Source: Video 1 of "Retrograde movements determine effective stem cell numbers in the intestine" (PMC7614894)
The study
The authors use intravital microscopy, mathematical modelling and culture assays to compare stem cells carrying the marker Lgr5 in small and large intestinal crypts, and ask which of them act as long-term stem cells.

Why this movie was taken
It is part of an in vitro migration assay. Single Lgr5+ cells (red, confetti-RFP) were sorted from mouse small intestinal organoids (Lgr5-EGFP-ires-creERT2; R26R-confetti) into round-bottomed, ultra-low attachment wells with Matrigel. Four panels: Lgr5+ cells alone (top left); with added Wnt3a (top right); with Paneth cells, PC (yellow, confetti-YFP; bottom left); with PC plus IWP2, a porcupine inhibitor that blocks Wnt secretion (bottom right). Circles and thin coloured lines appear to be overlays from the tracking software (TrackMate); lines are already drawn in the first frame. Spinning disk confocal, 10x objective, one image every 15 min; the clock (h:min) runs from 00:00 to 04:45. Scale bar length is not stated.

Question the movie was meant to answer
How do single Lgr5+ cells behave over time in each condition, and does their movement differ between conditions?

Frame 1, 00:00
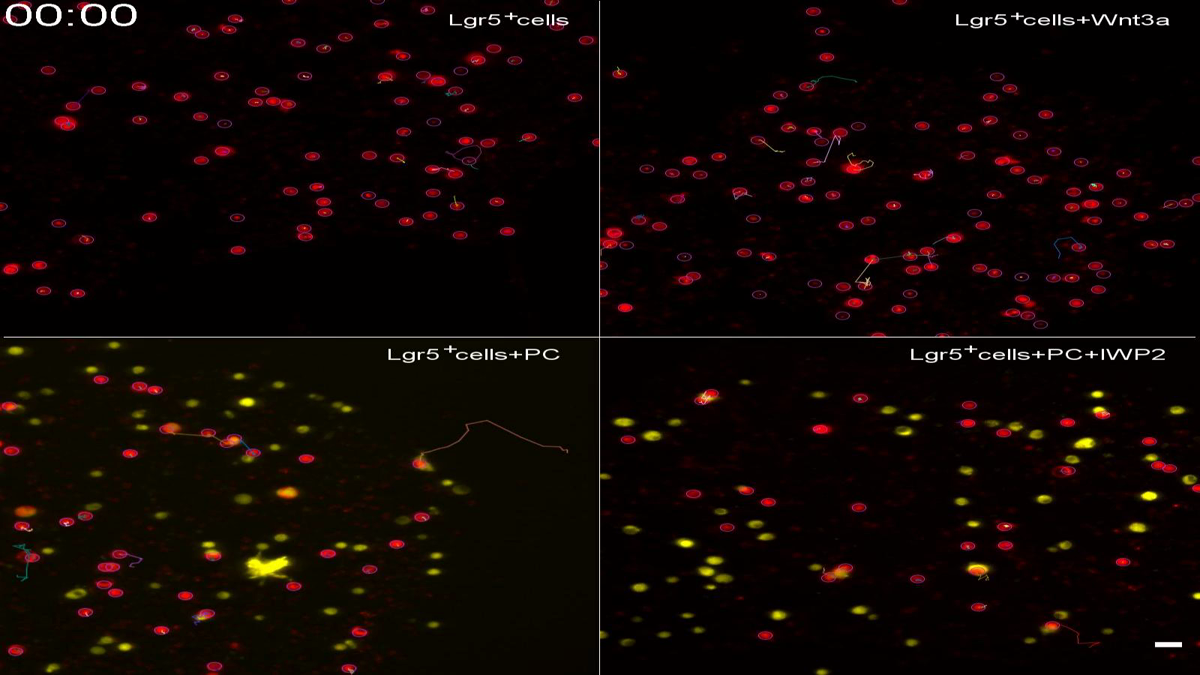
Single Lgr5+ stem cells, reported by confetti-RFP, have been taken out of the crypt and must now survive and move without an epithelium around them. In the small intestinal crypt base, these cells sit wedged between Paneth cells, which supply Wnt3, EGF and Notch ligands, while division elsewhere pushes cells up and out of the niche. A stem cell able to move back toward the base could keep its place, so the assay asks whether niche signals, Wnt in particular, promote movement. Wnt3a supplies the ligand alone; Paneth cells (YFP) supply the wider niche; IWP2 blocks porcupine, the enzyme that lipidates Wnts for secretion, while leaving Paneth cells and their other signals present.

At the start, most stem cells are compact, rounded and scattered in all four conditions, as expected of freshly dissociated cells with no visible front or rear. Some RFP and YFP cells already adjoin or overlap, with and without IWP2, though at this magnification overlap need not mean contact. One bright, irregular YFP mass with projections is probably a clump or debris. The tracks drawn at time zero probably show whole trajectories, so they are not yet evidence of movement.

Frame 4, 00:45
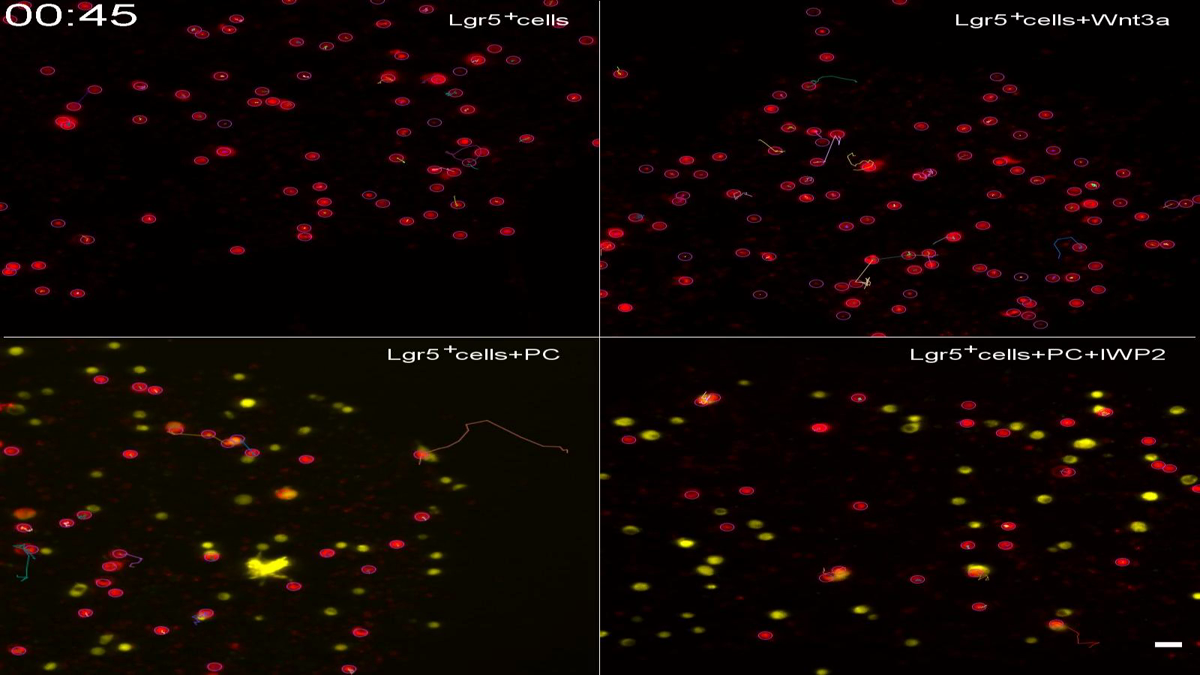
Most Lgr5+ stem cells in all four conditions stay rounded and nearly stationary over these 45 minutes. They are probably still rebuilding the adhesion and actin polarity needed to crawl after dissociation, and some may be damaged or dying.

A few cells already move, in more than one condition. With Wnt3a, one stem cell creeps slightly at first, then takes a larger step of about one cell width by 00:45, and a larger, brighter RFP cell or cluster nearby shifts steadily. With Paneth cells, the stem cell that has the longest track advances about one cell width, half of it in the first 15 minutes, and remains beside YFP signal. Among stem cells alone, one moves just over a cell width, mostly between 00:30 and 00:45, and another edges toward a neighbouring pair. Movement therefore needs neither added Wnt nor a Paneth cell, and probably reflects the cells' own actin and myosin. Neighbours hold position, so bulk drift of the gel cannot explain these shifts, and the cells follow tracks drawn at time zero, as whole trajectories would.

With IWP2 almost nothing moves; one YFP signal disappears and a stem cell fades, possibly by leaving focus. A few movers are too little evidence for a Wnt effect.

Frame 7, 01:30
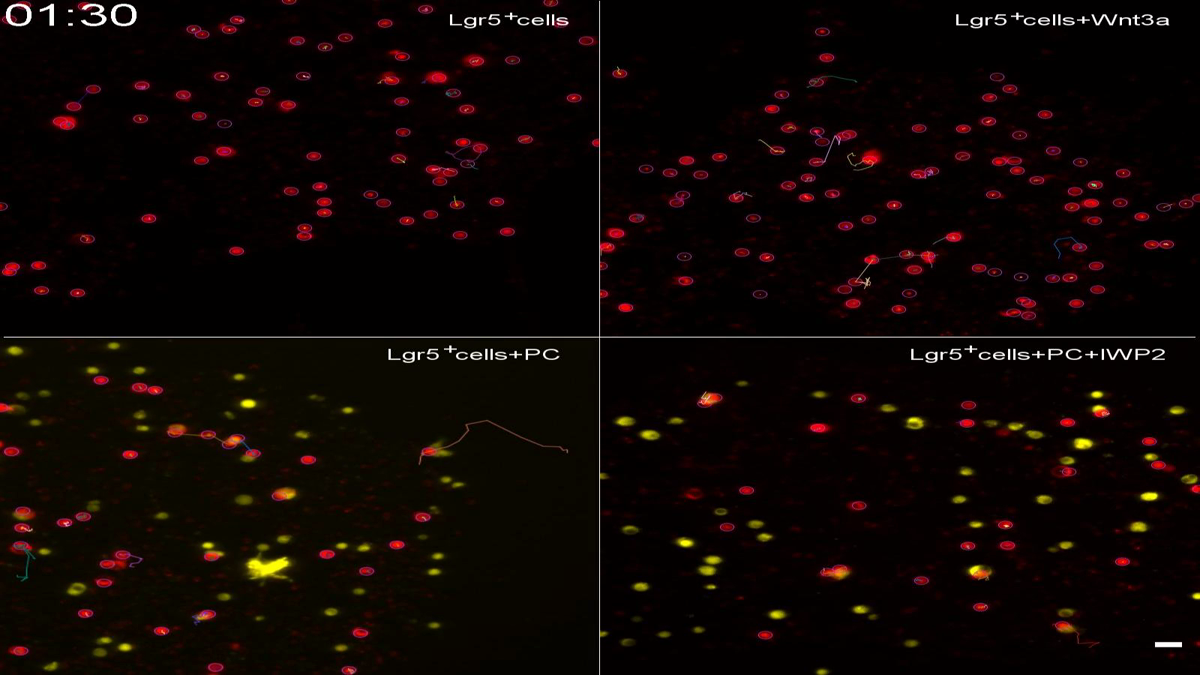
Most Lgr5+ stem cells remain rounded and in place in every condition, so even 90 minutes in, Wnt3a or Paneth cells have not produced a general switch to motility. Local rearrangement dominates. With Wnt3a, one stem cell closes a small gap over about 30 minutes until it overlaps its neighbour, which could be early cell adhesion, though overlap in projection does not prove contact. The larger RFP cell or cluster shifts about a cell width and becomes more compact; its earlier elongation now looks like fluctuating protrusion rather than stable polarization. Stem cells alone also begin to gather, as one closes by nearly a cell width on a neighbouring pair.

With Paneth cells, the long-track stem cell makes one clear step, of about two thirds of a cell width, between 01:15 and 01:30. YFP signal projects from two sides of it at 01:15 and as two prongs ahead of it at 01:30, as if YFP processes, or two YFP cells, were probing around it. With IWP2, one stem cell beside YFP signal also begins to move a short way along its track, and mixed RFP/YFP groups change shape in place. Small movements therefore persist with porcupine blocked, perhaps through cell-intrinsic contractility or Wnt-independent contact.

Several dim stem cells vanish or fade with Wnt3a and in both Paneth cell conditions, through death or loss of focus.

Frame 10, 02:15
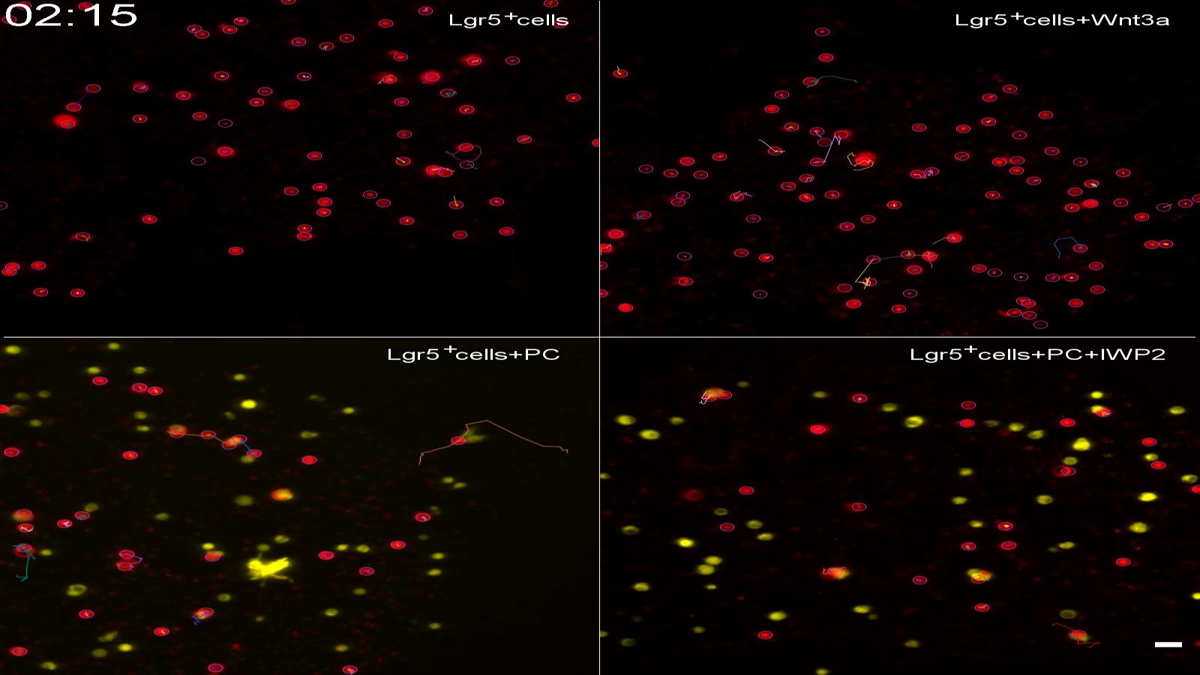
The Lgr5+ stem cells are now pairing and clumping, while a few cells in different conditions begin directed travel. With Paneth cells, the long-track stem cell advances about two and a half cell widths in steady steps. The YFP signal travels with it on its leading side, irregular rather than round. With IWP2, another stem cell moves in the same way: it covers about one and a half cell widths along its track, with YFP signal stretched ahead of it from 01:45. Contact could let each stem cell migrate with its partner, or a motile YFP cell could be pulling it. Because the arrangement also occurs with Wnt secretion blocked, newly secreted Wnt is probably not needed for it, provided the inhibitor is working.

Stem cells alone also move and draw together: one shifts about a cell width as it meets a neighbour, until the two can no longer be told apart, and a nearby trio tightens. E-cadherin adhesion plus cortical contraction could drive this, without added Wnt. With IWP2, a mixed RFP/YFP group also rearranges in place.

With Wnt3a, most cells stay put and the larger RFP cell or cluster shifts only slightly, so the added ligand has still not produced widespread migration.

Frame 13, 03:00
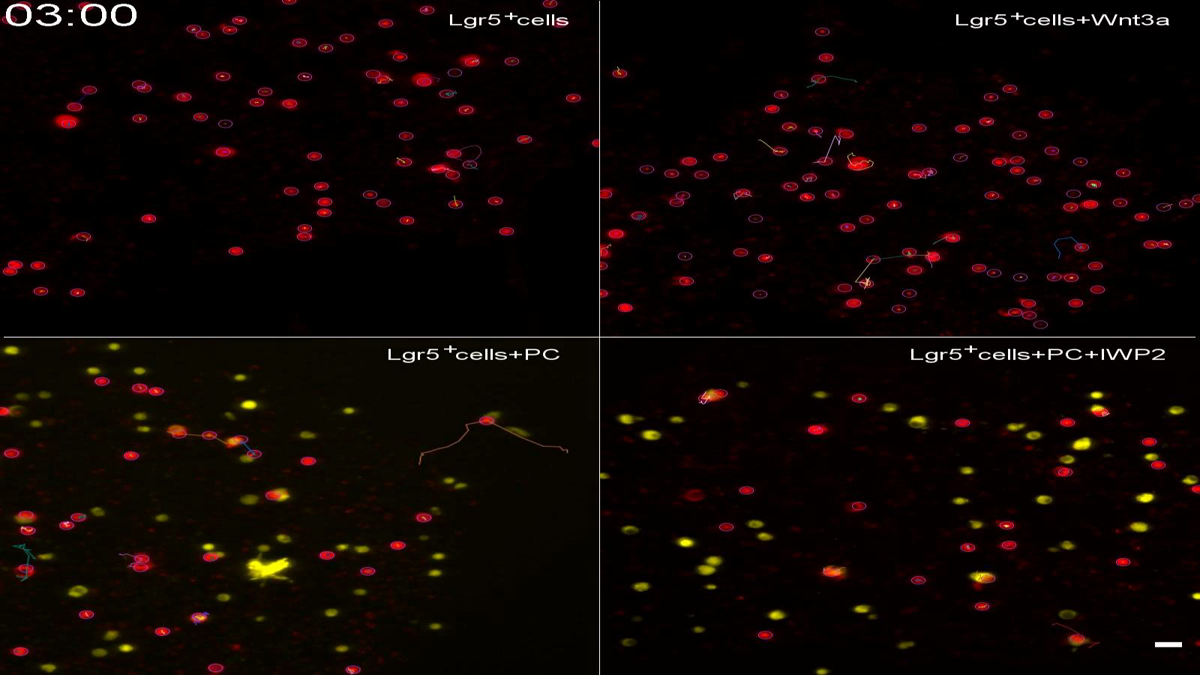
The stem cell with the longest track, cultured with Paneth cells, speeds up and changes course: it steps forward, turns aside by less than a cell width, then steps forward again, covering nearly four cell widths of path in 45 minutes. The YFP signal splits around it. By 02:30 one lobe lies against the stem cell and a thin one reaches ahead; at 02:45 the near lobe sits behind the stem cell and a dark gap separates the thin one, about two cell widths in front; by 03:00 both are ahead again. One spindly YFP cell with a process too thin or out of focus to see could do this and guide or tow the stem cell, but two YFP cells fit the gap just as well. Such a shape is unusual for a Paneth cell, so identity is uncertain.

Motility in this condition is not limited to that cell: a stem cell pair shifts together by about one cell width, and another stem cell creeps about two cell widths along its track. With IWP2, the stem cell that had been travelling beside YFP slows, and mixed groups mostly change shape in place. Its earlier advance under the same block argues against reading this lull as lack of Wnt.

Stem cells alone still gather, one approaching a bright neighbouring clump at a steady pace. With Wnt3a most stay put, though one dim cell starts to creep along its track.

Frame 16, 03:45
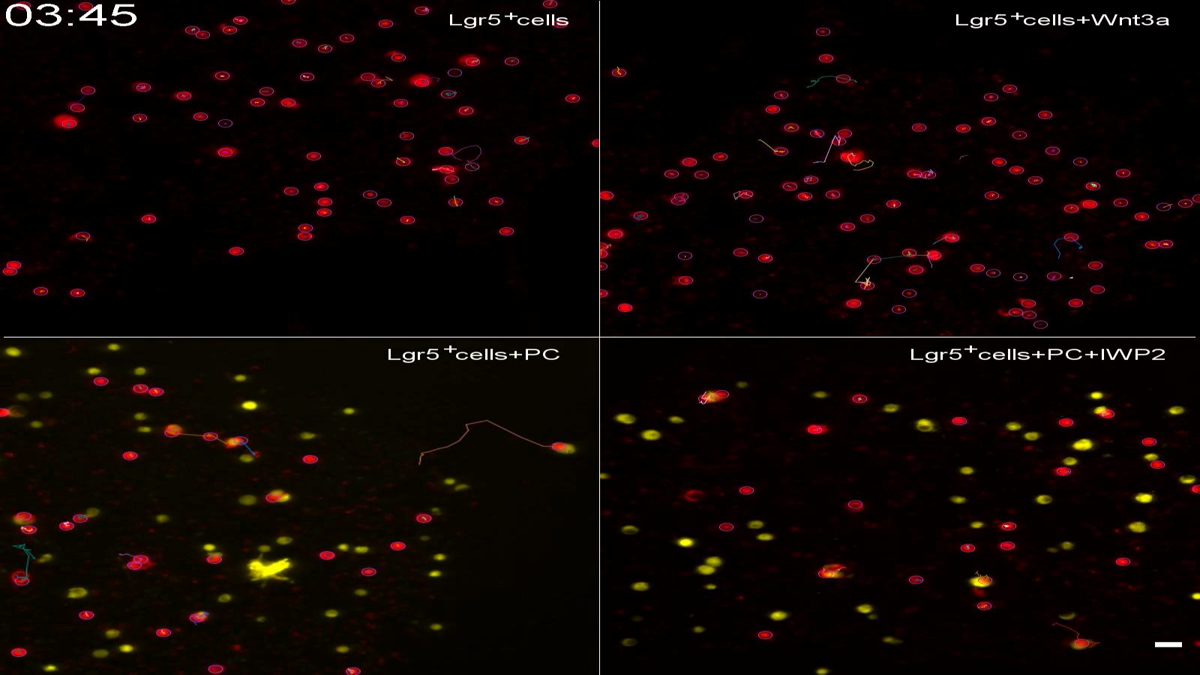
With Paneth cells, the stem cell that has the longest track makes its fastest advance of the movie so far, over three cell widths between 03:00 and 03:15, then about two and about one in the next two quarter hours. During the first jump the two YFP lobes are replaced by one compact signal on its leading side, and the stem cell arrives close to where the forward lobe had been. That fits a YFP cell that extends, grips the matrix and then contracts, bringing the stem cell up behind it; two YFP cells drawing together remain possible. The partner stays compact while the stem cell goes on moving, so travel does not require an elongated partner.

With Wnt3a, two stem cells travel while their neighbours stay put. The dim one that had started to creep now covers nearly two cell widths, and another, still until about 03:15, moves over one cell width and begins to curve. Motility is intermittent and cell-specific despite shared ligand, perhaps reflecting differences in recovery or adhesion. One apparent leap to a neighbour is more likely a stem cell vanishing at 03:30 while a second cell beside that neighbour becomes distinct and takes over its track.

With IWP2, mixed groups mainly change outline in place, so contractility persists without much displacement. Most stem cells alone remain stationary.

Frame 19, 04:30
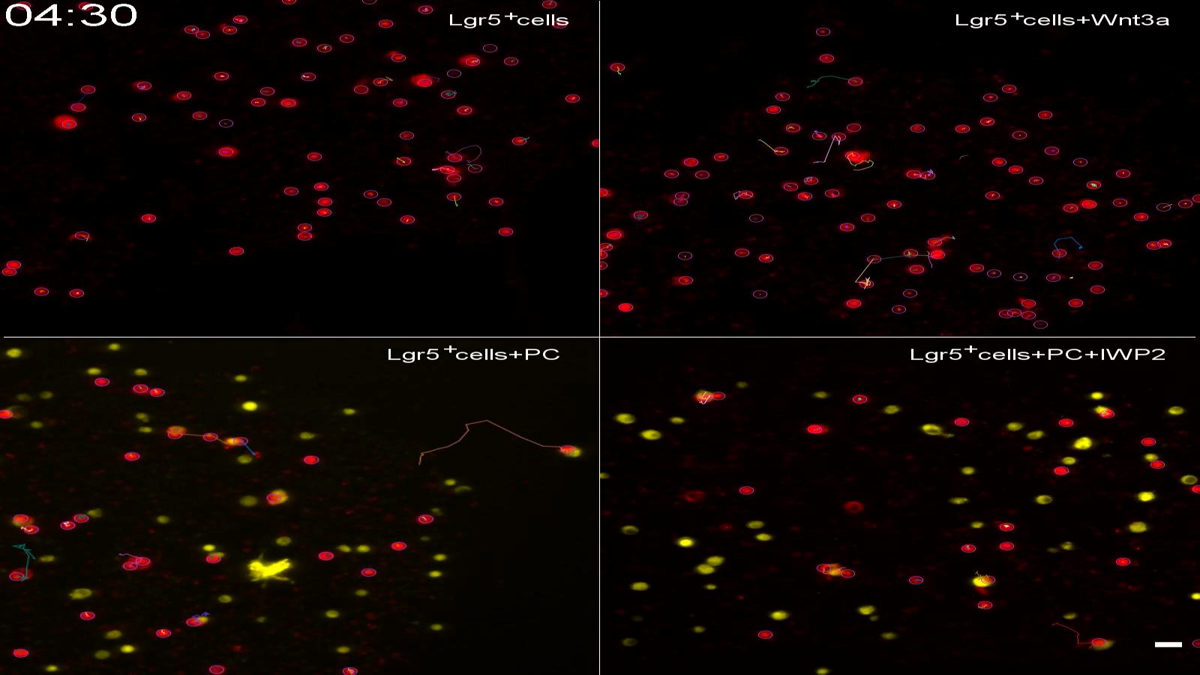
The longest journey ends while a few other stem cells keep moving, so motility comes in bouts that are not synchronized between cells. With Paneth cells, the longest-tracked stem cell has almost stopped at the end of its drawn path, its YFP partner still compact against its leading side. The pair may be between protrusion cycles, or have lost traction on the matrix.

With Wnt3a, a few stem cells behave differently in the same medium. The dim traveller takes one more step of about a cell width and halts; another crawls about two cell widths along a curved path, with no neighbour touching it; a third, still until 04:00, closes on a bright neighbour until their signals meet. That turning path suggests transient polarity without a shared gradient, while the late approach could lead to adhesion. Most others stay put.

With IWP2, the stem cell that travelled earlier beside a YFP cell starts again and advances over one cell width, fastest early. A stem cell in another mixed group shifts about one cell width, and a YFP cell grows a lateral extension, or bleb. Blocking Wnt secretion therefore abolishes neither movement nor shape change.

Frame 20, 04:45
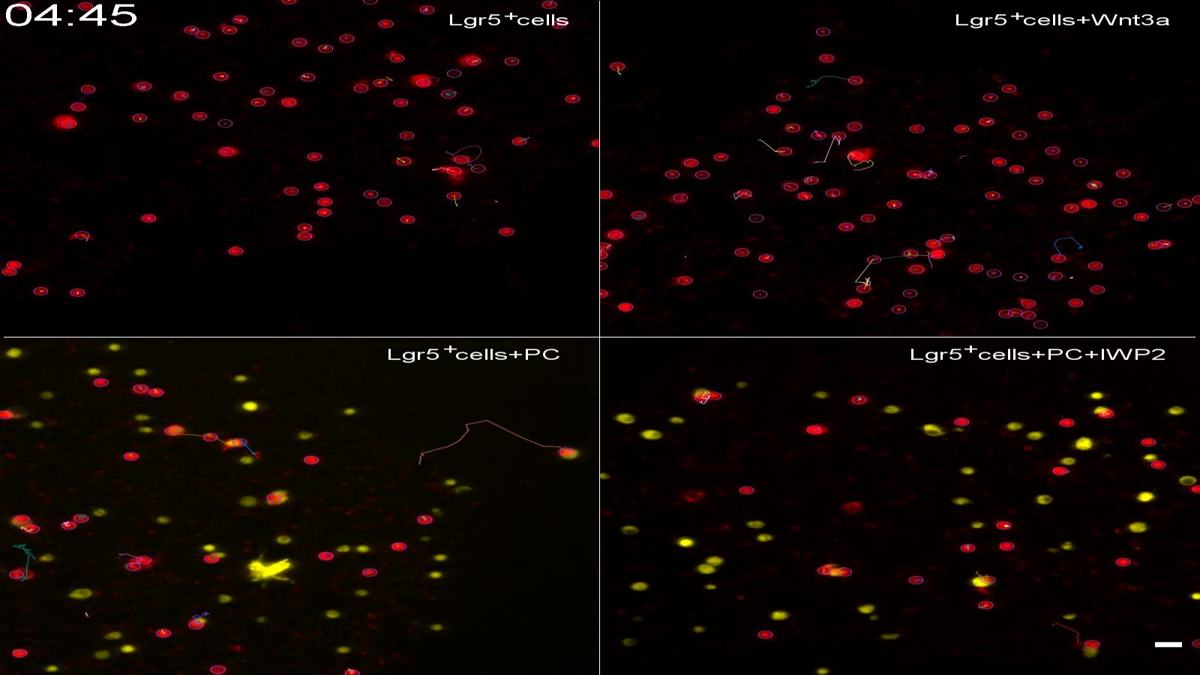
By the last interval, most remaining movement is small adjustment at cell contacts. With Paneth cells, the longest-tracked stem cell barely advances but now overlaps its YFP partner more fully, leaving YFP mainly on its leading side. The two cells could be tightening their adhesion under cortical tension or one could be sliding over the other. The partner has the same compact shape as during the last part of the journey, so its rounding alone does not explain the stop.

With IWP2, the travelling stem cell slips back about half a cell width and its YFP partner bulges out to one side, so the pair is still rearranging. Among stem cells alone, the one that had been circling a bright clump takes a half-width step and comes up against it. With Wnt3a, the cell on the curved path is still advancing. A few stem cells vanish alone, with Wnt3a and with Paneth cells, by death or loss of focus.

Over the whole movie, most stem cells ended within about half a cell width of where they began in every condition. The longest journey, about eleven cell widths from start to finish, occurred beside a YFP cell with Wnt secretion intact, but a similar pair travelled nearly four with secretion blocked. One pair in each well cannot separate Wnt signalling from towing or chance. A treatment effect would need pooled tracks and replicate wells.

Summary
In the crypt, Lgr5+ stem cells sit among Paneth cells that supply Wnt and other niche signals, and neighbouring stem cells can move into a damaged crypt base within two hours (PMC6054609). Here the stem cells are dissociated, so any movement must come from their own cytoskeleton, from the matrix or from contact with other cells. Most stayed rounded and nearly still throughout in all four conditions. A few moved about a cell width within the first 45 minutes, including stem cells alone, which gathered from then on and formed clumps by about 02:15. With Paneth cells, one stem cell travelled about eleven cell widths net beside YFP signal: steadily from 01:15, fastest between 03:00 and 03:15 as two YFP lobes gave way to one compact signal, and almost stopped after 04:00. With IWP2, one stem cell beside a YFP cell travelled nearly four cell widths in two bouts, about 01:15 to 02:15 and after 03:45. With Wnt3a, the two longest late journeys began after 02:15 and after 03:15, each with its own timing. About 15 to 20% fewer stem cells could be distinguished at the end in every condition, through death, loss of focus or merging into clumps.

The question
The movie answers this partly. Individual behaviour is clear: most stem cells barely move, and movers are few and intermittent (compare 00:00 with 04:45). For cells that could be followed almost throughout, the typical net displacement was only 0.1 to 0.3 cell widths in every condition, with no clear difference between them. What differs is the rare travellers: about eleven cell widths with Paneth cells, nearly four with Wnt3a, nearly four with IWP2, and under three for stem cells alone. This is compatible with niche Wnt promoting movement, but does not show it: one pair dominates, and a similar pair moves with IWP2. Some long, straight tracks join stem cells that stay in place or vanish, so they are probably linking errors. Speeds pooled across replicate wells are needed.

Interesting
1. The stem cell that travelled farthest moved with YFP signal mostly ahead of it and made its biggest jump as that signal became compact, as if a partner extended, gripped and contracted. An IWP2 pair travelled with YFP ahead during its first bout. The shared travel is clear; towing is possible but rests on two pairs, and the split YFP signal could be two cells. Paneth identity could be checked with lysozyme staining, and force tested by ablating the partner or inhibiting its myosin.

2. With Wnt3a, a few stem cells began moving hours late while neighbours in the same medium stayed still. Recovery from sorting, adhesion or Wnt responsiveness may vary. The heterogeneity is clear; its cause is unknown, and stem cells alone also included a few movers. A live Wnt reporter with a viability dye, imaged overnight, would help.

3. Stem cells alone drew together, and mixed groups kept rearranging with IWP2. Adhesion and contractility may rebuild contacts without newly secreted Wnt. I am fairly confident of the clustering, less so of true contact. E-cadherin blockade, blebbistatin and high-resolution 3D imaging could test this, with a Wnt reporter confirming that IWP2 worked.

